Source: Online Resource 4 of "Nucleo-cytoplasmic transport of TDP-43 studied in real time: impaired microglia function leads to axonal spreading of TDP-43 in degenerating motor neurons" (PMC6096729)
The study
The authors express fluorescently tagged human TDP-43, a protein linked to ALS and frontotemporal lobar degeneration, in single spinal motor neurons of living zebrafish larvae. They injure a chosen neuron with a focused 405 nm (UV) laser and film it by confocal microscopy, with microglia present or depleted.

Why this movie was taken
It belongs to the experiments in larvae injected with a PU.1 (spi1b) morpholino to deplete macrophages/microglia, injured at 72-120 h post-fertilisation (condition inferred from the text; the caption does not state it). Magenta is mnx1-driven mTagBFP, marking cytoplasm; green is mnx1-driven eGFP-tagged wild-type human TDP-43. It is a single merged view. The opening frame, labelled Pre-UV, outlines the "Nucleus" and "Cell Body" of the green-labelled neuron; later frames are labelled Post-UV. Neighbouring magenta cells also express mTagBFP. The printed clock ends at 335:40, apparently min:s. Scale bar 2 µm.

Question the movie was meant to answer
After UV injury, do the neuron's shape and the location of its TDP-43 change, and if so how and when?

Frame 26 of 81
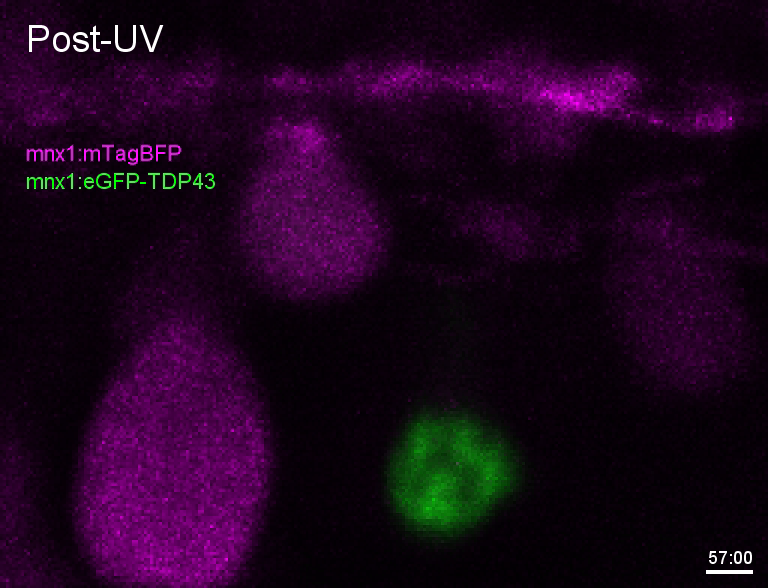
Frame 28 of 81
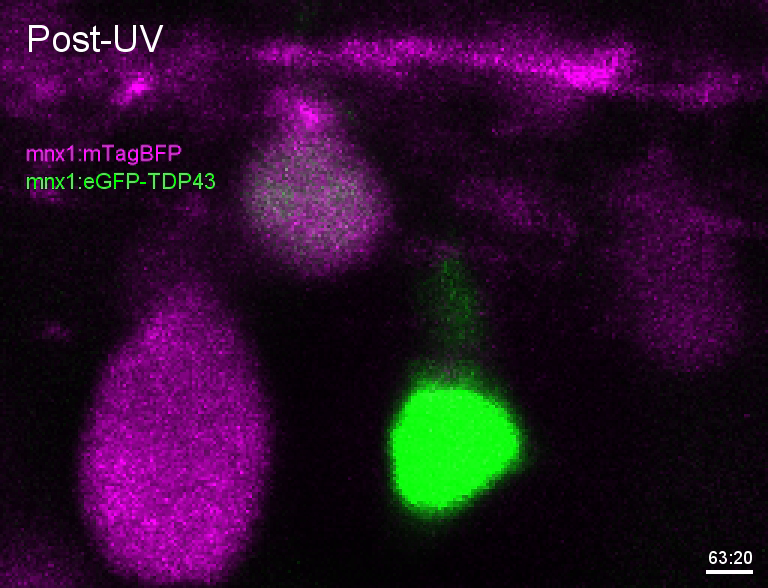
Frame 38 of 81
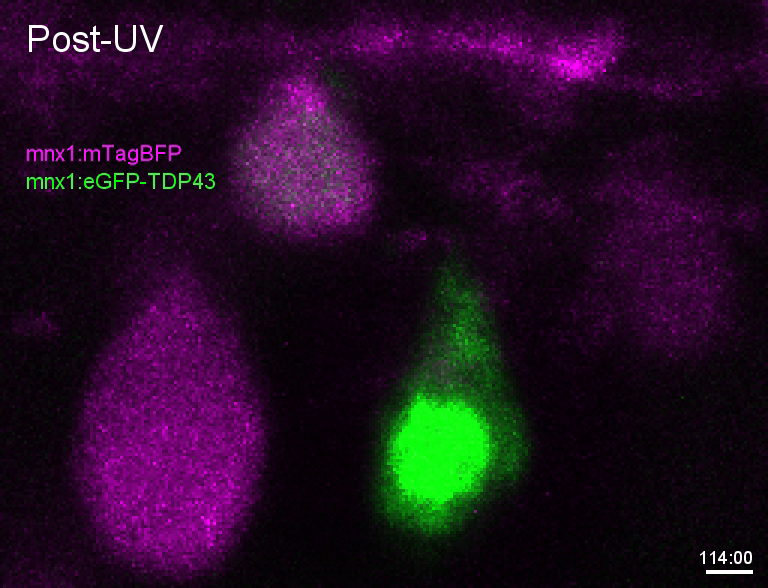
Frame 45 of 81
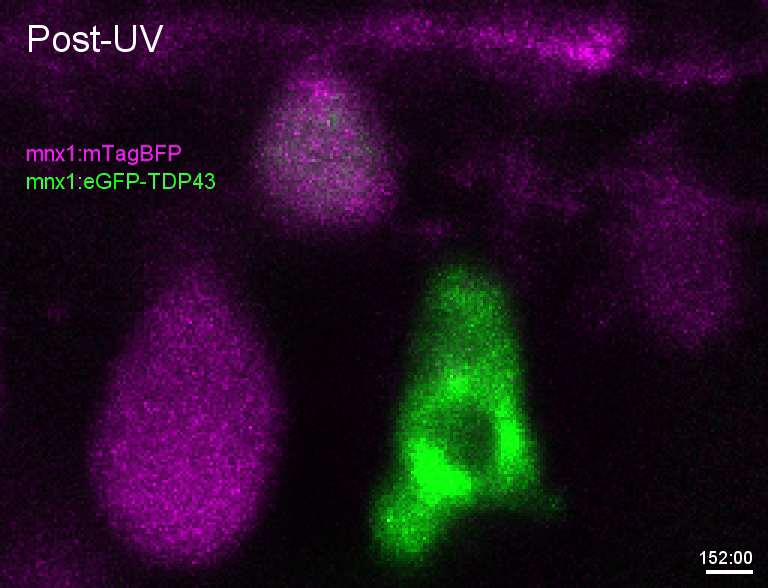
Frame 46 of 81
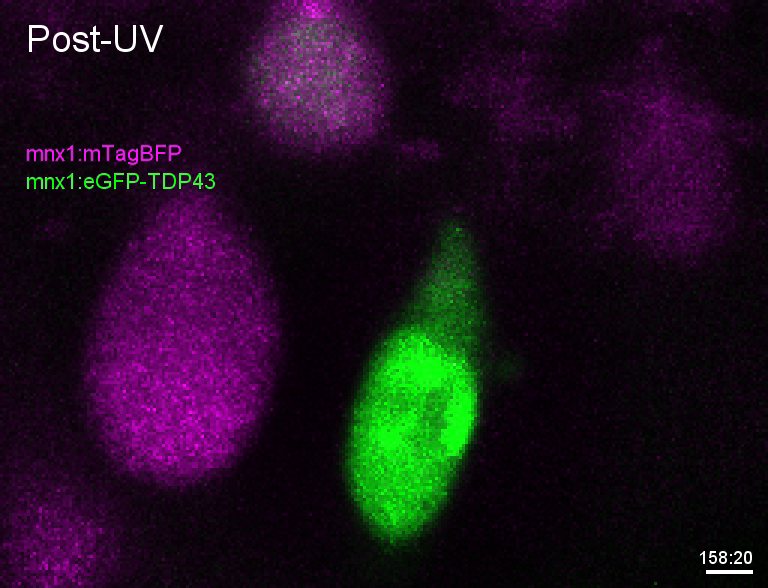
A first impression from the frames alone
TDP-43 leaves the nucleus after a long delay, then spreads over tens of minutes before the soma collapses. Seen: the nuclear pool stays compact through 57 min. Diffuse cytoplasmic eGFP-TDP-43 rises clearly between about 101 and 114 min, and the compact pool breaks up by 133-152 min, well before the collapse after 190 min. The nearest neighbour does not brighten in step. Inference: a lag followed by gradual spread suggests a triggered failure of import, RNA retention or pore selectivity, not direct laser rupture. It leaves unresolved whether the soma distortion from 120 min is a cause or a consequence.

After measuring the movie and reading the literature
Injured neuron's nuclear TDP-43 leaks out before collapse
In one laser-injured motor neuron, a protein normally held in the nucleus clearly spreads into the cell body about 100 to 114 minutes after injury and before the cell collapses, as the source paper already reports, but the quiet period beforehand is partly created by changed image settings, and the cause of the leak is untested.

The decisive tests of mechanism cannot be run: the movie has no inert tracer, no envelope marker and no unsaturated stack. What follows is one neuron.

After a 405 nm laser injury, this motor neuron keeps bright, granular TDP-43 in its nucleus for about an hour. TDP-43 then appears in the cell body, and only later does the cell round up and collapse. The main event is real. At unchanged settings (63-152 min), taper green divided by neighbour green stays at 0.68-0.97 to 101 min, then reaches 1.24 at 108 min and 2.25 at 114 min. The neighbour does not brighten. The compact nuclear pool breaks up by 133-152 min, and collapse follows 190 min.

Two parts of the first reading fail. Display or detector settings change between frames 27 and 28, when neighbour, taper, nucleus and background all jump, so the "compact" nucleus at 57 min cannot be compared with later frames. Before that jump the relative taper signal already creeps upward, so the lag is not flat. And most of the first rise takes about 13 min, followed by a plateau, rather than a smooth spread.

One measurement cuts against a simple leak from nucleus to empty cytoplasm. The taper was green before injury (0.29 of the nucleus) and nearly empty in the first frame after it (0.02), and relative to the neighbour it never regains its pre-injury value. The laser may have bleached or emptied the cytoplasm, or focus and display may differ. MOESM5 shows no such loss and MOESM6 shows a smaller one, with settings unverified.

Redistribution is seen in 3 of 5 other movies, and a delay timed from injury in 2 of those 3 (MOESM5, MOESM9). MOESM7 is saturated; the sub-lethal case MOESM3 shows none by eye.

The best explanation is delayed loss of nuclear confinement during cell death, about 75%. Immediate emptying by laser rupture is disfavoured. Import failure, loss of RNA retention and pore failure remain untested. Passive TDP-43 egress is established in cultured cells, and delayed death after this laser is already known.

The source paper reports the phenomenon, with variable delays, and its Fig. 5 evidently shows this neuron from 2h00 to 3h09. What remains is small: an onset time in one cell, a warning about settings, and a hint that leak precedes rounding, whereas the discussion places it after swelling. That order is clear in only 1 of 3 measured cells; in MOESM5 and MOESM6 the two rise together. Fig. 6 was not opened; its caption and movie concern fragment release in another neuron.

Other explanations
(a) Focal shift or gain change: near certain for the jump at frame 28; about 5% for the 101-114 min rise.
(b) Selective failure of import or RNA retention with an intact barrier (a subtype of the main explanation): about 15%; passive TDP-43 egress, faster under transcription block, is shown in HeLa cells (PMC5935713, PMC5935693); untestable here.
(c) UV bleached or cleared cytoplasmic fluorescence and part of the later rise is refilling. For: the drop from 0.29 to 0.02; the MOESM6 ratio also falls from 0.35 pre to 0.20 post, at different settings. Against: MOESM5 keeps its cytoplasmic level (38.9 to 38.1); the abrupt step and nuclear break-up are not refilling. So a drop in 2 of 3 measured movies, none with verified settings. About 30% as a contributor to the slow creep, under 5% as the whole explanation.
(d) Direct laser rupture of the nucleus: about 5%.
Contributors overlap, so these do not sum to 100.

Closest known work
Nearest: PMC6096729 (source, opened): same phenomenon and evidently the same neuron in Fig. 5. Left as new: only the onset time in one cell (101-114 min) and the display-setting caveat.
PMC5935713 (opened): TDP-43 egress in HeLa cells is CRM1-independent, size-limited and faster when transcription is blocked; no dying neuron.
PMC5935693 (opened): active import and passive export set TDP-43 localisation in cultured cells; no injury.
PMC4553390 (opened): same 405 nm ablation of zebrafish spinal neurons, death in minutes to hours depending on power, area and dwell; so delay is expected; no TDP-43.
PMC5206745 (abstract only): calpain cleaves nucleoporins in dying ADAR2-lacking motor neurons; candidate mechanism.
PMC10931518 (abstract only): RNA-dependent complexes retain nuclear TDP-43.

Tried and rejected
Integrated green as a mass balance: rejected, the nucleus saturates from frame 28 and settings change. Soma outline from magenta: not possible after UV. Whole-movie nuclear/cytoplasmic ratio: rejected because of steps at frames 9, 28, 46 and 53. Neighbour normalisation: used only to frame 45, where it leaves the frame. First pre-UV taper box included outline graphics; redone in an interior box. MOESM6 as evidence for a delay: withdrawn, since its clock zero is not shown to be UV time and cytoplasm is already green. Fig. 7c's small early rise (about 141-150 min) may coincide with a display step in MOESM9; not pursued.

